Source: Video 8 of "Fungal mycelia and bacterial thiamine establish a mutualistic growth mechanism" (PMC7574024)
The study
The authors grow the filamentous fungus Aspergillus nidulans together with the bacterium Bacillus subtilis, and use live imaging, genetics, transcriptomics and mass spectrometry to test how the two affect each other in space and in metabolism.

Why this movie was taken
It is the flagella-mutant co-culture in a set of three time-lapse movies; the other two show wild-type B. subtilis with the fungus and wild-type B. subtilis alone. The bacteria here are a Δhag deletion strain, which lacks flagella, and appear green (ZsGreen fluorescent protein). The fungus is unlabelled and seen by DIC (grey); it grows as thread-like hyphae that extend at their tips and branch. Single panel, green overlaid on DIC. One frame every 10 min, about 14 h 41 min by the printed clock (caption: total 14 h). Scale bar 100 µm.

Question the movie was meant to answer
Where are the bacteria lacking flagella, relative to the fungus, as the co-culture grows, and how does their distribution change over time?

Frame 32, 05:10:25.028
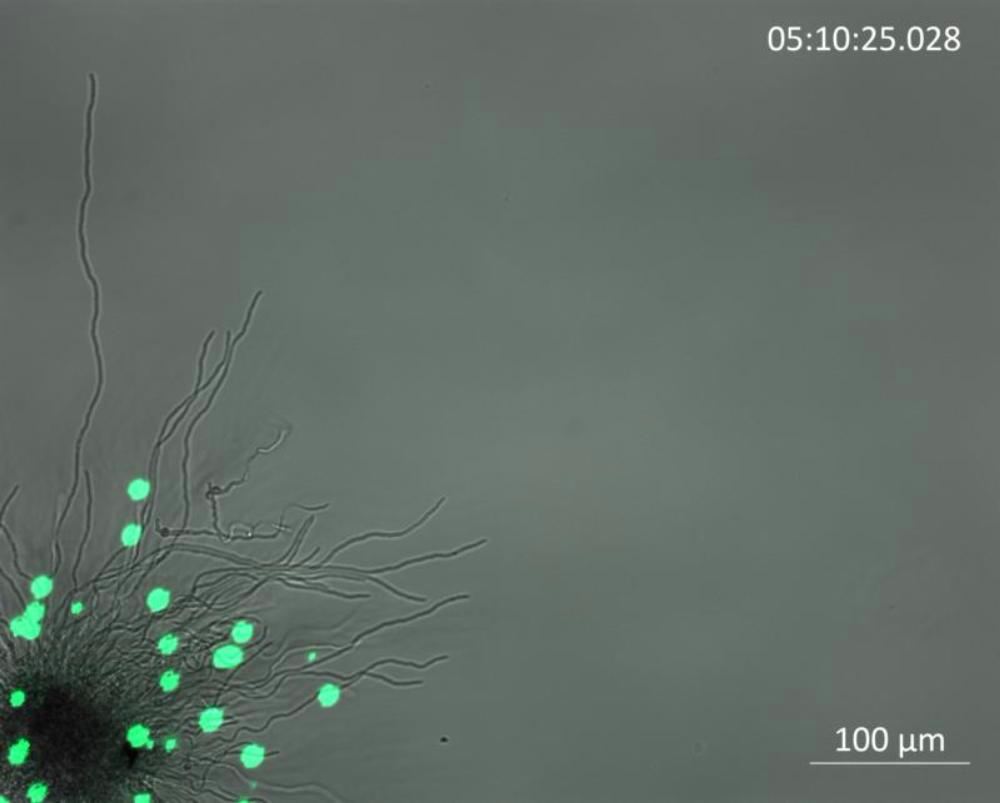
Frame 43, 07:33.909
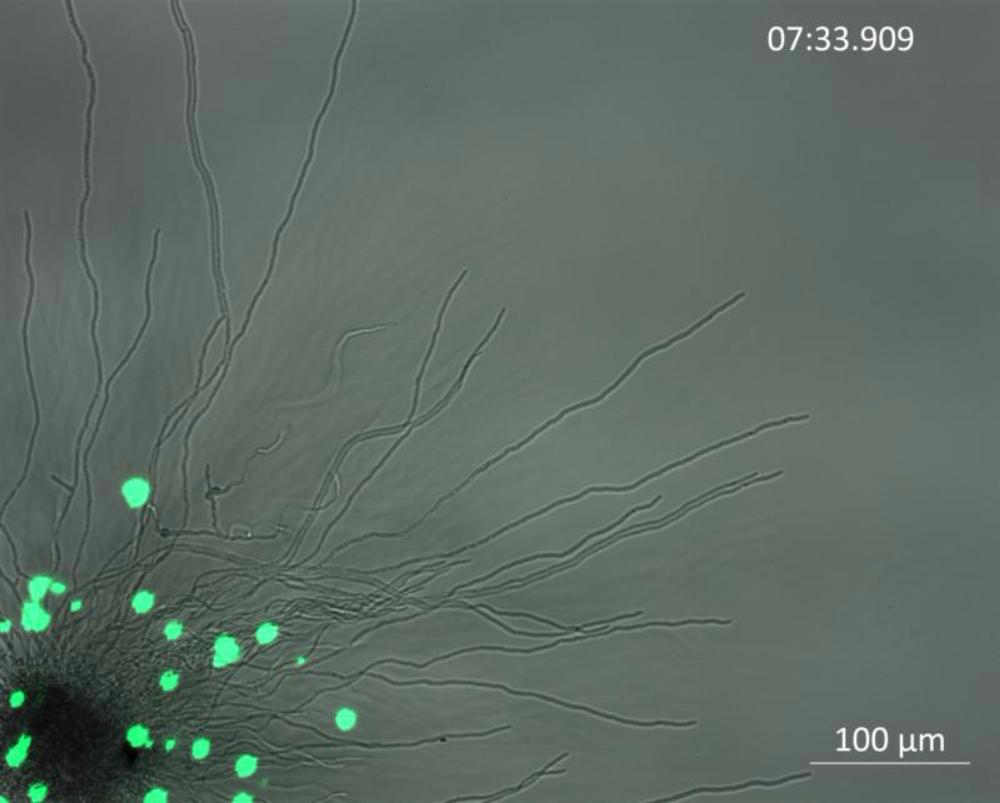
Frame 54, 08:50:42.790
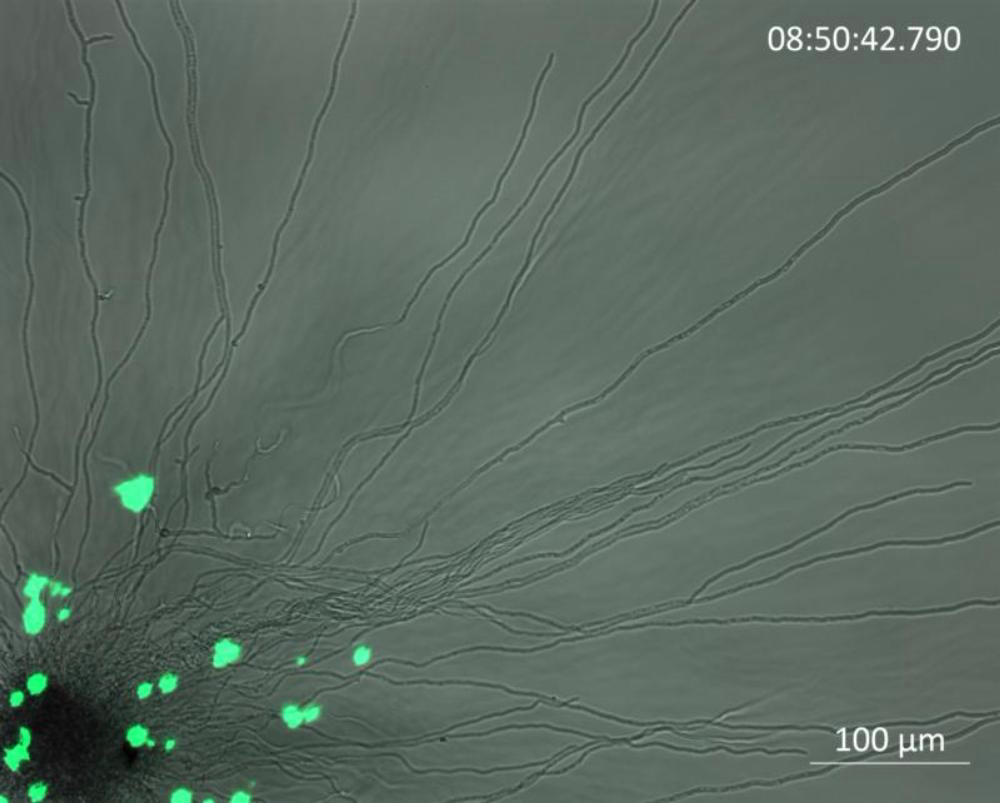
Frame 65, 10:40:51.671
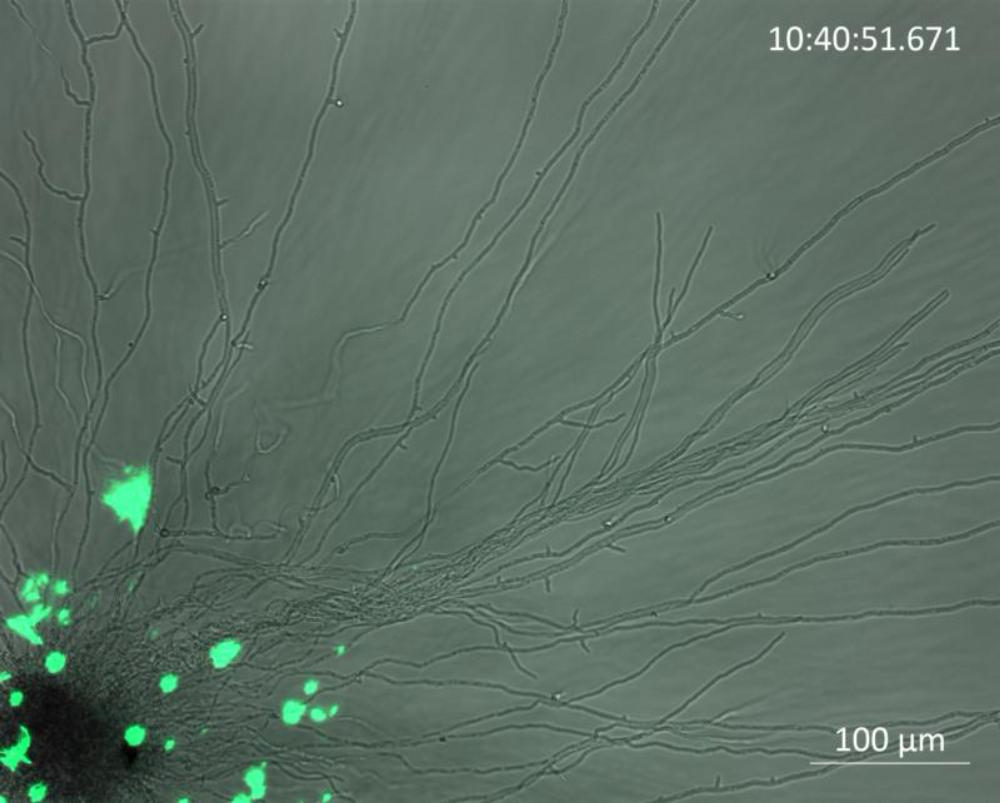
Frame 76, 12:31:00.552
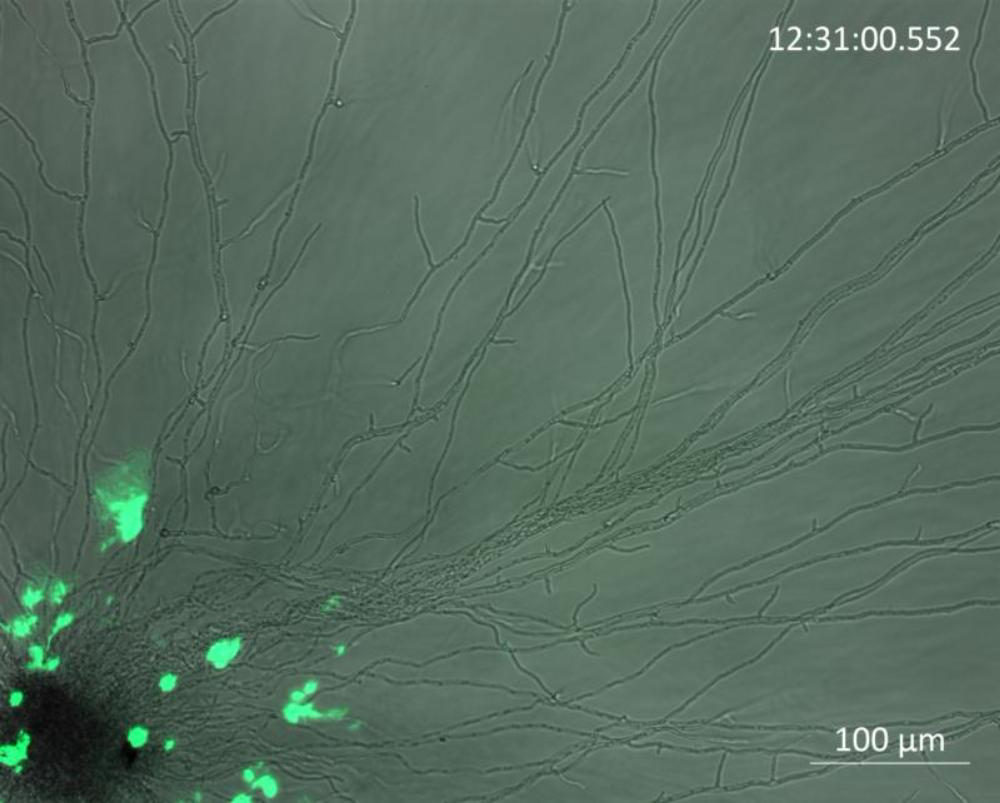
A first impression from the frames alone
Some small bacterial clumps show almost no growth for 9-10 hours beside an actively growing fungus. Seen: a fragment only a few micrometres across appears by frame 28. A speck that is probably the same one, after a shift of about 25 µm around frames 63-65, is still no larger at the end. Round clumps on the fungal mass keep or slightly lose footprint from about frame 32 to 89. Established: B. subtilis on usable medium would double many times in that period. Inference: isolated bacteria here may be growth-arrested through starvation, fungal inhibition, sporulation or dormancy, or division may be balanced by loss. Because a tiny fragment cannot hide much growth as thickness, it is a cleaner case than the large saturated patches.

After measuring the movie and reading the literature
Some bacterial clumps stop growing, fungus or not
One speck of flagella-less bacteria beside a growing fungus kept nearly the same size and brightness for over ten hours, and five bright specks of normal bacteria without any fungus also failed to grow while their neighbours did, so a fungus is not required for such stalling.

The key test cannot be run: there is no movie of the flagella-less strain without fungus, and no viability or sporulation marker. What can be said is narrower.

A single green fragment, about 30 um2, lies among the outer hyphae. It was found in 62 of 63 frames from 27 to 89 and did not grow for 10.3 h: slope -0.010 +/- 0.003 per hour, CV 7%. It is probably one object through a jump at frames 64-65, but a blind linker did not join the halves; each half is flat by itself. The stall is not general. Of 16 units followed for 4 h or more, 6 enlarged, 7 were flat and 3 shrank; of 9 reaching the last frame, 5 shrank slightly after frame 30 and 4 enlarged. A third or more of clump pixels are clipped for most of the movie, so only the fragment is a clean case.

Does this need the fungus? In V7, wild-type bacteria alone, 5 of 11 units failed to grow between frames 18 and 60 while 4 grew 3.7- to 16-fold and 2 merged into the colony. With local background the five are flat over 9 h; in a wider aperture with global background they rise 1.25- to 1.43-fold, against 3.3-fold or more for growing units. So a stalled minority arises without fungus and with flagella. I give about 55% to the fragment being in such a state. This is inference across strains, and the cause is untested.

Against an ordinary reading: several clumps first enlarged, then levelled off, so the fragment's parent was probably not dormant from the start; delta-hag alone forms a lawn by 16 h (Fig S4C), while green footprint here is flat from frame 40 to 88. Depletion, tryptophan need or the fungus could contribute. I earlier argued that one clump stalled before contact; zoomed frames put a hypha beside it by frames 18-20, so timing decides nothing and I withdraw that.

The paper prints this movie's kymograph with level bands (Fig 2B) but reports only spread. Wild-type bacteria grow in co-culture at least as well as alone. The nearest opened work is uneven growth resumption in E. coli (PMC4822139) and non-growing subpopulations in B. subtilis mutants (PMC13729185).

Verdict: a real stall in one fragment, ordinary in kind, cause unknown. Unsaturated z-stacks of delta-hag alone and with fungus, with a viability dye, would settle it.

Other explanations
1. Arrest of the parent clump by local conditions (depletion, oxygen, packing, tryptophan need: 168 is trpC2) (25%). For: several clumps enlarge then level off, ramp-then-flat break between frames 6.5 and 16.5 in the five fully followed. Against: breaks are threshold-dependent, two fits failed, a clipped brightening halo could mimic enlargement; 6 of 16 tracks enlarge.
2. Fungus-specific inhibition or starvation (10-15%). For: delta-hag alone makes a lawn by 16 h in Fig S4C, total green footprint here is flat from frame 40 (8449 px) to 88 (7921). Against: specks stall without fungus; 4 of 9 units lasting to frame 89 enlarge beside the hyphae; wild-type DNA is slightly higher in co-culture. Contact timing decides nothing: a hypha is already close to clump F by frames 18-20.
3. Division balanced by shedding (5%): no stream of daughters within 45 px, but pieces at 27-39 px in frames 77-79 and 88-89, and dim single cells would be missed.
4. Plasmid-free dark progeny (5%): ZsGreen is on a plasmid; single cells are not resolved in DIC.
5. Clipping alone: rejected for the fragment's footprint, open for large clumps.

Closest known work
Nearest opened: PMC4822139 (passages), isogenic E. coli with heterogeneous growth resumption and remaining non-growing cells. Same: stalled units beside growing sisters. Differs: species, no fungus, flow cytometry. PMC13729185 (passages): non-growing small-cell subpopulations in B. subtilis ytr mutants during adaptation; same species, different genotype. PMC7798453 (passages): delta-hag B. subtilis (3610) colonises A. niger hyphae like wild type under agitation; no clump followed over time. Abstract only: PMC6385201 (starved B. subtilis doubling in about 4 days) and PMC5467244 (mycelia let B. subtilis spores germinate and grow, the opposite direction). Source PMC7574024 opened. Left as new: one 10 h record of a stalled delta-hag fragment among A. nidulans hyphae, a setting rather than a new kind.

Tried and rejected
Withdrawn after a check: my earlier statement that clump F levelled off well before hyphae reached it. Zoomed frames show a hypha close by at frames 18-20, and F's area rose until frame 15 then dropped 550 -> 464 px as it rounded, which pulls its fitted break early. First fragment tracker jumped to a neighbouring clump, replaced by an area-gated one. V6 'arc top' (64 -> 184 px, then flat with falling signal) is confounded by swimming and background. V6 ring (192 -> 884 px in 1 h) is too fast for growth alone. V6 'branch' (204 -> 1132 px) is motile wild type, so not a growth rate. V5 fades within 1 h.

